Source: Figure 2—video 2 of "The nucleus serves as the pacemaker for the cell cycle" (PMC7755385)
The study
The authors spread thin layers of cycling Xenopus laevis egg extract (cytoplasm, no intact cells) in wells of a 96-well plate under mineral oil, film repeated cell cycles, and ask where in the extract mitosis starts. Extracts are compared with different added components.

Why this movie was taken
It is a second example of extract supplemented with demembranated sperm, which supplies chromatin that can form nuclei, and centrosomes. Red is SiR-tubulin, brighter when bound to microtubules: high in interphase, low in mitosis. Green is NLS-mCherry, which collects in nuclei in interphase and disperses when the nuclear envelope breaks down. Such extract can organise into cell-like compartments. Single panel showing one round well, epifluorescence, 5x objective. The printed clock runs from 1.2 to 900.0 min; the paper gives 30 s to 2 min between acquired frames. No scale bar is visible in the frames supplied.

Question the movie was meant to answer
Where in the well does each mitosis begin, how does it spread, and does this change over successive cycles?

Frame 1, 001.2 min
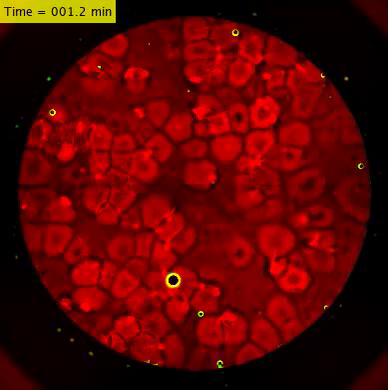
The system is undiluted frog egg cytoplasm that keeps running the embryonic cell cycle without intact cells. In such extracts, newly made cyclin B activates Cdk1, feedback through Cdc25 and Wee1 makes that activation abrupt, and APC/C then destroys the cyclin and restores interphase. Because active Cdk1 promotes its own activation in neighbouring cytoplasm, mitosis can travel as a trigger wave from wherever it fires first. Added sperm bring chromatin, around which nuclei can assemble, and centrosomes, which nucleate microtubule asters. The experiment asks whether particular sites come to start these waves, and whether they change over successive cycles.

The extract now looks interphase-like: SiR-tubulin reports abundant polymerised microtubules, gathered into many cell-like territories separated by microtubule-poor borders, as expected where neighbouring asters meet. Organisation is uneven, with some territories crisp, some clustered around bright bundles, and some stretches still diffuse. Several territories have a microtubule-poor centre, perhaps where sperm chromatin or an early nucleus excludes tubulin. NLS-mCherry has not visibly concentrated in any of them, so import-competent nuclei have probably not yet formed or filled; the few bright rings are more likely bubbles or droplets. One frame cannot show whether different regions share the same cycle phase.

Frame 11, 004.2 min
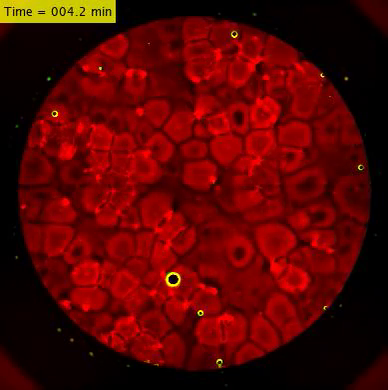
The extract is still in interphase and its asters are settling into a tighter tiling. Microtubule territories near the well's middle have spread slightly toward one another and become more polygonal, with narrower, sharper microtubule-poor borders. This fits asters growing until they meet neighbours; in other egg-extract work, antiparallel overlaps at such meetings recruit factors that keep a zone of low microtubule density. Some formerly diffuse stretches, including near the well edge, now show faint territories, so organisation is catching up unevenly.

Several territories have also hollowed: their microtubule-poor centres are wider and darker, most clearly in an oval one above the middle and a round one below it. Dynein may be carrying membranes and organelles inward, displacing microtubules, or a nucleus may be assembling there. NLS-mCherry remains unconcentrated in these centres, so an importing nucleus is not yet supported. No region shows the broad SiR-tubulin loss expected of mitosis, so no wave origin is visible yet.

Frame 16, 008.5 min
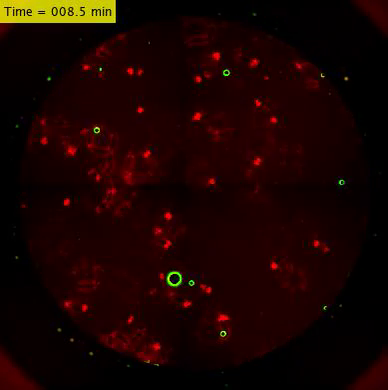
The extract has entered its first mitosis of the movie: SiR-tubulin collapses across nearly the whole well within about four minutes, and territories and borders vanish together. Active Cdk1 probably drives this by making microtubules short-lived. By 5.3 min the loss had already begun in several separate patches, including the upper left, the left edge and the lower right of centre, while clusters rich in bright bundles stayed bright longer and still hold faint residue. So there is no single origin or front. In other extract work trigger waves travel roughly 60 µm/min, too slow to cross a millimetre-scale well in this time; the extract was probably already close to synchronous, with small local timing differences.

Compact tubulin foci survive, many where bright spots already sat in interphase. These may be mitotic asters or spindles around sperm centrosomes and chromatin, though stable tubulin aggregates are possible. NLS-mCherry still marks no nuclei, so envelope breakdown cannot be scored. Several rings slid inward while the foci stayed put, supporting bubbles or droplets.

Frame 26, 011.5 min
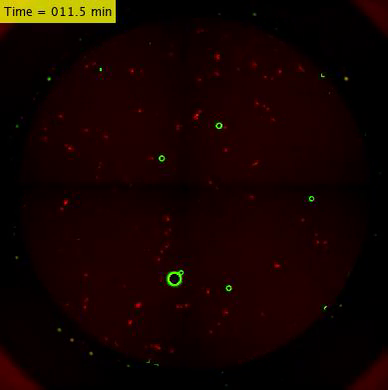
The last interphase holdouts have entered mitosis, leaving the whole well in a low-polymer state. The faint network left in the bundle-rich clusters is almost gone by 9.0 min, within a minute or two of the previous frame. The most persistent clusters, left of the middle and near the lower edge, therefore lagged by only a few minutes. That supports near-synchronous entry rather than a wave crossing the well.

The surviving tubulin foci have also dimmed and shrunk, as expected if high Cdk1 activity keeps microtubules short and turning over quickly. By 11.5 min several have been replaced by rows or pairs of smaller foci, clearly in the column below the middle, and faint new foci have appeared elsewhere. Bundles may be breaking up into individual centrosomal or chromatin-associated asters. In a standard well of about 6 mm, many gaps exceed 100 µm, too wide for the two poles of one spindle. No asters are regrowing, so mitotic exit is not yet visible, and NLS-mCherry still marks no nuclei.

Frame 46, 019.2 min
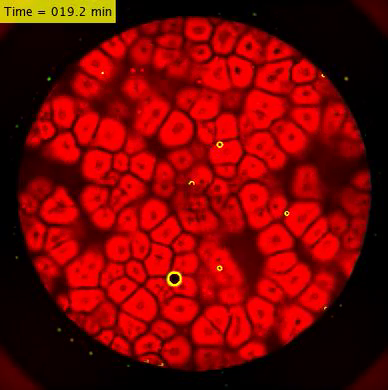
The extract has exited mitosis and rebuilt interphase asters, probably because APC/C has destroyed cyclin and falling Cdk1 activity lets microtubules grow long again. Foci across the well were already enlarging by 12.0 min. They became solid discs by 14.5 min, hollowed from about 15 min, then met and flattened into polygons with thin microtubule-poor borders by 19.2 min. Large and small asters arose side by side, so exit shows no clear single origin or front either.

Most surviving foci were therefore active organising centres rather than inert aggregates; a pair toward the upper left that stayed small may be an exception. The row near the right edge became adjacent, separately bordered territories, supporting the idea that bundles had split into several centres. Some territories still hold several dark centres without borders between them. Dark gaps, such as the one right of the lower middle, had few foci nearby, so nucleator shortage could explain them. NLS-mCherry still marks no nuclei in the hollow centres.

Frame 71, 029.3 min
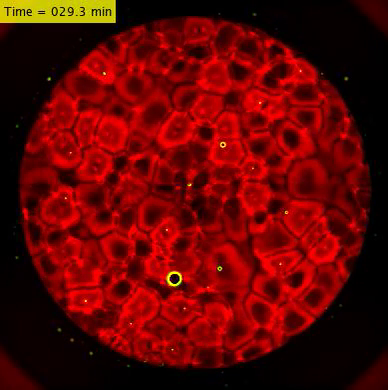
The extract is in interphase again and has assembled its first nuclei that visibly import NLS-mCherry. About a dozen compact puncta of the reporter appear from roughly 22 min and sharpen by 26 min, mostly inside territories that keep their microtubules around the centre. Sperm chromatin has probably gained an envelope there, although some filled territories show no punctum.

Many other territories instead hollow widely after 23 min and leave SiR-tubulin in a rim, with bright strands and knots along some borders by 29.3 min. Because these large dark centres lack NLS-mCherry, the earlier suggestion that such hollows might be nuclei is weakened; organelles carried inward by dynein could displace the microtubules.

Microtubules first filled the former gaps by about 22 min, consistent with growth from neighbouring asters. SiR-tubulin then dims overall, but borders and nuclear puncta persist, unlike the earlier mitotic collapse, so no second mitosis or wave origin is yet evident.

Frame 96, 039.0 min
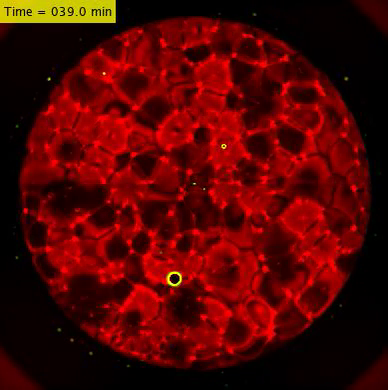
The extract is entering its second mitosis, and this time the start sites are local and coincide with nuclei. In the lower-left territory and the one below the large bubble or droplet, NLS-mCherry puncta still present at 35.5 min are gone by 36.0 min, indicating envelope breakdown. SiR-tubulin then falls from the inside out: below the bubble, a small central hole at 36.0 min erases most of the territory by 39.0 min. So here the envelope goes at about the time microtubule loss begins. The left-edge and upper-right nuclear territories also go dark after losing their puncta, while a nucleus just above the bubble still holds its reporter. The lasting upper-left punctum was already there at 1.2 min and survived the first mitosis, so it is probably a particle.

Neighbouring territories without a visible nucleus largely keep microtubule rims and bright border knots, so their older hollows alone do not mark mitosis. Unlike the first near-synchronous entry, this pattern suggests several nuclear sites firing early. Nuclei probably advance Cdk1 activation by concentrating cyclin B–Cdk1 and its activators, although their centrosomes could contribute. The expanding, partly merging dark patches show mitosis spreading from these sites, either by local trigger waves or because the cytoplasm around them was almost ready by itself. One common front has not formed.

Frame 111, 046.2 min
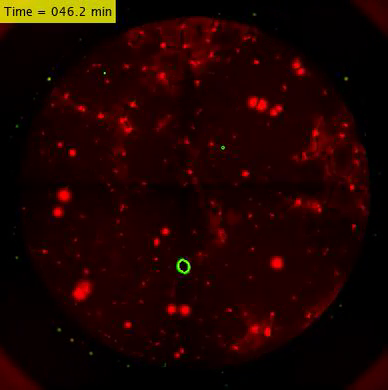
The second mitosis has spread outward from several early sites, and those same sites are already leaving it. Left of the middle, two nuclear NLS-mCherry puncta go out between 36.0 and 41.5 min, and an oval SiR-tubulin void opens around their positions by 43.2 min. Around this and the earlier sites, smooth-edged voids widen and merge, leaving strips at 44.3 min and remnants near the top, right edge and lower right by 46.2 min.

The voids widen by roughly 100 µm/min up to 41.5 min and nearly 200 µm/min just before they merge, if the well is about 6 mm. That exceeds the roughly 60 µm/min reported for mitotic waves in extract with few nuclei [PMC7314552], so neighbouring cytoplasm was probably already near the Cdk1 threshold. In other extract work, faster early spread that slows as the cycle lengthens is read as sweep waves giving way to trigger waves [PMC7314552].

Asters regrow largest where clearing came early, including the lower left and left edge, so exit broadly follows entry order. Several come in pairs, perhaps separated spindle poles, whereas the lower right regrows around a single centre.

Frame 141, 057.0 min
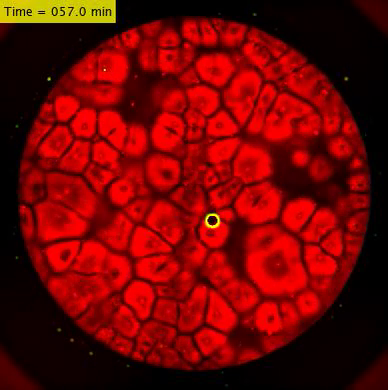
The extract completes its second mitotic exit, rebuilding interphase asters in a staggered order; cyclin destruction has presumably let Cdk1 fall first at the early-entering sites. Asters at the lower left, left edge and upper right have the head start, and smaller ones appear along the lower-left edge from 47.3 min. They fill the lower part of the well by 52.2 min and most of it by 56.5 min. The late-entering right side keeps small asters in a microtubule-poor gap, so exit inherits much of the order of entry, unlike the first cycle.

The lone lower-right aster becomes the largest territory, growing outward at roughly 40 µm/min if the well is 6 mm, helped by its early start and open space. Microtubule-poor borders persist within several early pairs, including those at the left edge and near the bottom. This supports separated spindle poles dividing cytoplasm between them, although the lower-left pair fused. Some asters have dark central slits, but NLS-mCherry has not reconcentrated there, so importing nuclei are not yet evident.

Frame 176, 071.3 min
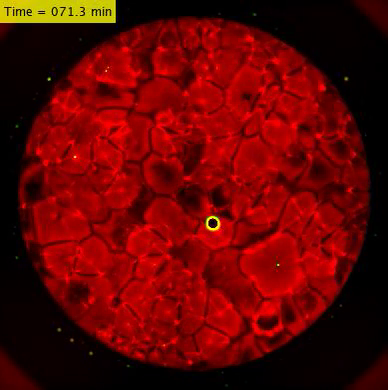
The extract passes through its third interphase in this movie and, by 71.3 min, probably shows the first local signs of another mitosis. Asters filled the remaining gaps at the upper left and right by about 62.5 min. SiR-tubulin then dimmed broadly while borders gained bright strands and knots, the same late-interphase sequence as last cycle.

A few nuclei are importing again: NLS-mCherry forms a punctum at the centre of the large lower-right aster by about 62.5 min and sharpens, consistent with chromatin regaining an envelope. Several other territories, including the left-edge and lower-right ones, hollow gradually without the reporter, probably through organelle accumulation.

Two dark centres are different because they open abruptly between 68.3 and 71.3 min: one in the lower left, near an early site of the second mitosis, and a small one right of the upper middle. They resemble the hole that preceded clearing at 36 min, about one cycle earlier. Without spread or clear reporter loss, initiation there remains tentative.

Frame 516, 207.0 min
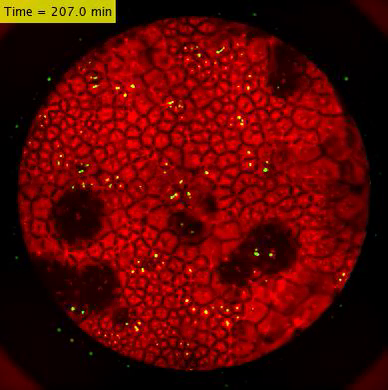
The extract has completed four more mitoses, starting near 72, 107, 139 and 171 min, and is entering the next from a few recurring sites. By 203.5 min it had divided into far smaller, more numerous territories, probably because centrosomes duplicate and separate each cycle: the lone lower-right aster of the second exit regrew as two at 83.5 min and four at 115 min. Many more clustered nuclei import NLS-mCherry, consistent with chromatin replication and segregation.

SiR-tubulin voids now reopen at the left, lower-left edge, centre, lower right and upper right, close to sites active at 173.3 min, giving a period near 34 min; several resemble second-mitosis locations. At the left, reporter puncta seen at 200.5 min are gone when the hole appears at 203.5 min. Its smooth front advances about 80 µm/min if the well is 6 mm, closer to a trigger wave than the earlier spread. Nearly every starting point lies beside a nucleus, typically within about 50 µm, whereas an average spot in the well is some 270 µm from one. Nuclei therefore probably help pace mitosis, although many nuclear clusters have not fired. Two lower-right puncta remain inside a void, probably awaiting envelope breakdown.

In the previous mitosis, the right edge, with large territories and few nuclei, entered and exited late.

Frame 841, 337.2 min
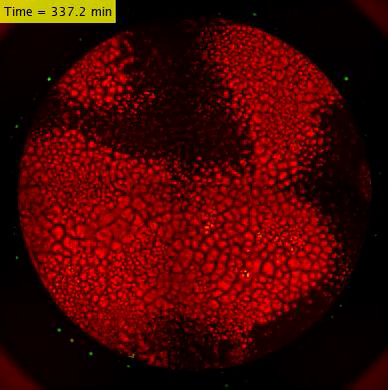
The extract has become patterned in space: nuclear clusters in its lower half start each mitosis, which sweeps outward, and mitotic exit follows in the same order. At 337.2 min asters have refilled the lower left and lower right, which cleared first, from 313 min. The late-entering upper middle and right edge still lack long microtubules. The previous exit, at 299.5 min, looked nearly the same, so timing differences now persist across cycles. The period is about 38 min, slightly longer than before; ageing or energy depletion may contribute.

Territories are smaller and far more numerous, fitting continued centrosome duplication, and NLS-mCherry nuclei form dense clusters each interphase. Several ignite early, whereas the nuclei-poor right edge waits to be swept, supporting nuclear pacing. The upper-left cluster fires late, so nuclei alone do not set timing. While still separate, the lower-left and lower-right voids widen at about 65–100 µm/min in a 6 mm well, near the range of a trigger wave.

Filled nuclei now remain inside the fresh voids and disperse about three minutes after the microtubules around them. Envelope breakdown therefore trails microtubule loss here, unlike the second mitosis, when the two nearly coincided.

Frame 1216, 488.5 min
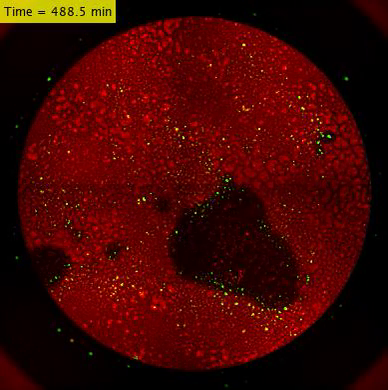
The extract now has one leading pacemaker: a dense nuclear cluster right of the lower middle starts the new mitosis and drives an outward wave, with weaker sites following. In this cluster, NLS-mCherry puncta return by about 464.5 min and brighten until 473.5 min. Microtubules then vanish among still-filled nuclei at 478.2 min, and the central puncta disperse by 482.3 min. A moving rim of puncta at the front therefore marks envelope breakdown trailing microtubule loss by a few minutes.

The front advances roughly 50–80 µm/min in a 6 mm well, consistent with a Cdk1 trigger wave. The same region led the preceding mitosis: asters were regrowing there at 449.5 min, while the bottom finished exit only after about 473.5 min. Its period now probably exceeds 39 min, so slowing continues.

Nuclei have multiplied, and territories are finer. Upper nuclear clusters also opened voids at 449.5 min, so initiation is not confined to the lower half, but nucleus-bearing cytoplasm near the bottom was still swept late.

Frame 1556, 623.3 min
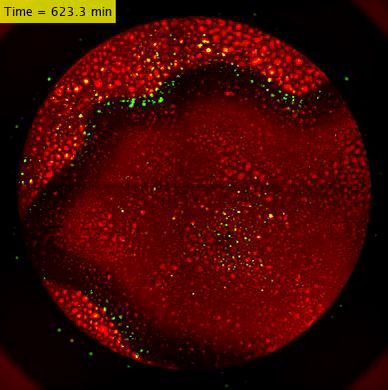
The extract is now organised around one dominant pacemaker, the nuclear cluster right of the lower middle, which sends out mitosis as a travelling ring. Cytoplasm inside the ring has exited and regrown asters, while cytoplasm outside is still in interphase. At 585.0 min asters were already returning at this source while the top edge was still in the preceding mitosis, so opposite parts of the well are nearly a full cycle apart.

Sites left of the middle and near the right edge open at about 590–595 min but are soon absorbed. The front moves roughly 30–60 µm/min in a 6 mm well, slower than before, with a rim of dispersing NLS-mCherry puncta. Nuclei-rich upper cytoplasm is swept last, after the nuclei-poor right edge, so distance from the pacemaker now matters more than local nuclei.

At the source, nuclei are importing again by 609–614 min. Dark gaps among them at 623.3 min may herald another firing, suggesting a period probably above 50 min.

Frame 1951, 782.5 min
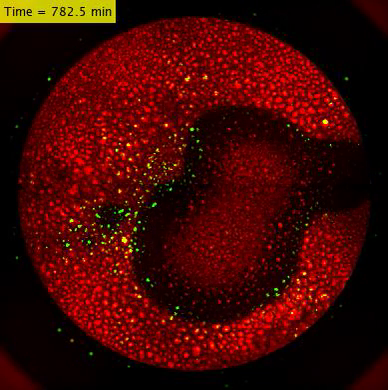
The extract still takes its timing from the nuclear cluster right of the lower middle, so the pacemaker region has held its position for hours. It reopened at about 625 min, soon after the gaps seen at 623.3 min, again at about 688 min and now at about 755 min. Those intervals of roughly 63 and 67 min continue the slowing. Its importing nuclei are plentiful by 743.3 min, dark gaps form among them by 753.0 min, and three SiR-tubulin voids are open by 758.5 min. The source is therefore several neighbouring foci, one of them above the original cluster, whose voids fuse by about 766 min.

The front advances about 40–50 µm/min in a 6 mm well, with dispersing NLS-mCherry puncta behind it and asters regrowing inside. It is therefore no slower than in the wave seen at 623.3 min, although the period has lengthened. The previous wave was still clearing the upper-left edge at 763.2 min, so successive mitoses coexist.

Nucleus-bearing sites near the right edge, by 772.2 min, and left of the middle, by 782.5 min, fire just ahead of the front. They apparently remain capable of starting mitosis but usually lag the faster source, perhaps with help from the approaching wave.

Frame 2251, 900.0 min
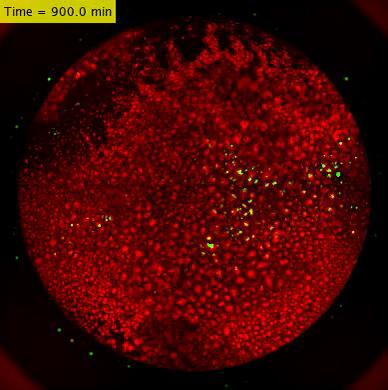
The extract ends the movie still cycling under the same dominant source, with another mitotic wave finishing at the well edge as the source returns to interphase. The source fired again at about 830 min, roughly 75 min after its previous opening, so the cycle has slowed further. The resulting ring also took in the right-edge site, and the left-of-middle site was opening ahead of the front at 863.3 min.

The front sweeps the upper left at about 35–45 µm/min in a 6 mm well and leaves only a fading strip at that edge by 900 min. Nuclei there keep NLS-mCherry just after microtubule loss at 897 min, then nearly lose it by 900 min, again showing delayed envelope breakdown. Asters regrow in the wave's wake, patchily along the top and lower left.

Importing nuclei multiply at the source and right edge from about 868 min, and a few return left of the middle by 890 min. No new void has opened, so the next origin is unseen. Overall, near-synchronous entry gave way to competing nuclear sites, then one dominant pacemaker region.

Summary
This undiluted egg cytoplasm ran 20 mitoses without intact cells. Cyclin–Cdk1 presumably triggered each microtubule collapse, and cyclin destruction let asters regrow. The first mitosis (about 4–9 min) was nearly synchronous and preceded visible nuclear import. By 22–29 min a dozen nuclei imported NLS-mCherry, and at 36–46 min the second mitosis opened at sites with nuclei.

Over later cycles asters multiplied and shrank, probably through centrosome duplication, while importing nuclei formed clusters. By 207–337 min recurring sites sent out fronts. By about 435–488 min a dense nuclear cluster right of the lower middle led, and by 575–623 min it dominated, with successive waves coexisting. The time between first and last entry across the well grew from 2.5 min to about 13 min at 205 min, 38 min at 480 min and 60 min from 575 min on. The interval between mitoses lengthened from 31–36 min to about 75 min, perhaps through ageing or energy depletion. At 900 min nuclei were importing again at the source as the last mitosis faded at the upper-left edge.

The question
The movie answers where and how mitosis spreads fairly clearly, and why only partly. The first entry had no single origin. The second began at scattered nuclei (36–41 min). At 205 min starting points lay typically within about 50 µm of a nucleus. Later mitoses came mainly from one region of neighbouring foci (478–488.5, 626 and 755–766 min). Exit came to follow entry order closely from about 205 min.

Apparent spread slowed from about 200 µm/min at 72–115 min, when cytoplasm was probably nearly ready everywhere, to about 110 at 240–400 min and 70 at 480 min, assuming a 6 mm well. It then held near 45 µm/min from 575 min while the cycle kept slowing. Between about 395 and 570 min the source repeated every 44 min on average, against 54 min at the upper left. The lag between them then settled near 55 min, as expected if the faster source had captured the slower cytoplasm.

Nuclei therefore probably act as pacemakers. However, some nuclear clusters fired late, and sperm also bring centrosomes, so this movie alone cannot separate the two. The authors' no-sperm movie still shows asters and repeated waves, from one edge, so nuclei are not the only possible origin. In other work, purified DNA without centrosomes sufficed for pacemaker-driven waves [PMC7314552].

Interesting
1. Asters became numerous throughout the well while importing nuclei stayed patchy. A lone aster at 47 min regrew as two at 83 min and four at 115 min. Without sperm, territories also form but stay large; with added centrosomes they shrink as here. Centrosomes may therefore duplicate and spread without much chromatin, although weakly importing nuclei could be missed. Confidence: moderate. Label DNA and centrioles together, and block DNA replication or Plk4.

2. Envelope breakdown came to lag microtubule loss. The two coincided within about a minute up to about 180 min, then the lag rose to 2 min at 205 min, 4 min by 360–440 min and 5–6 min after 520 min. Cdk1 activity may rise more slowly in aged extract, separating two thresholds, or larger reporter stores may take longer to leave. Confidence: high for the trend, low for the cause. Add a Cdk1 activity sensor and a large inert dextran to time envelope permeability.

3. Slowing falls mainly in interphase. The low-polymer phase lengthened only from about 10 to 14–16 min, while the rest of the cycle went from about 23 to 50–60 min. Slower cyclin synthesis or Cdk1 activation, a rising nuclear-to-cytoplasmic ratio, or depletion could explain this. Confidence: high for the split, low for the cause. Measure cyclin B and ATP over time, vary sperm dose, and replenish energy mix.

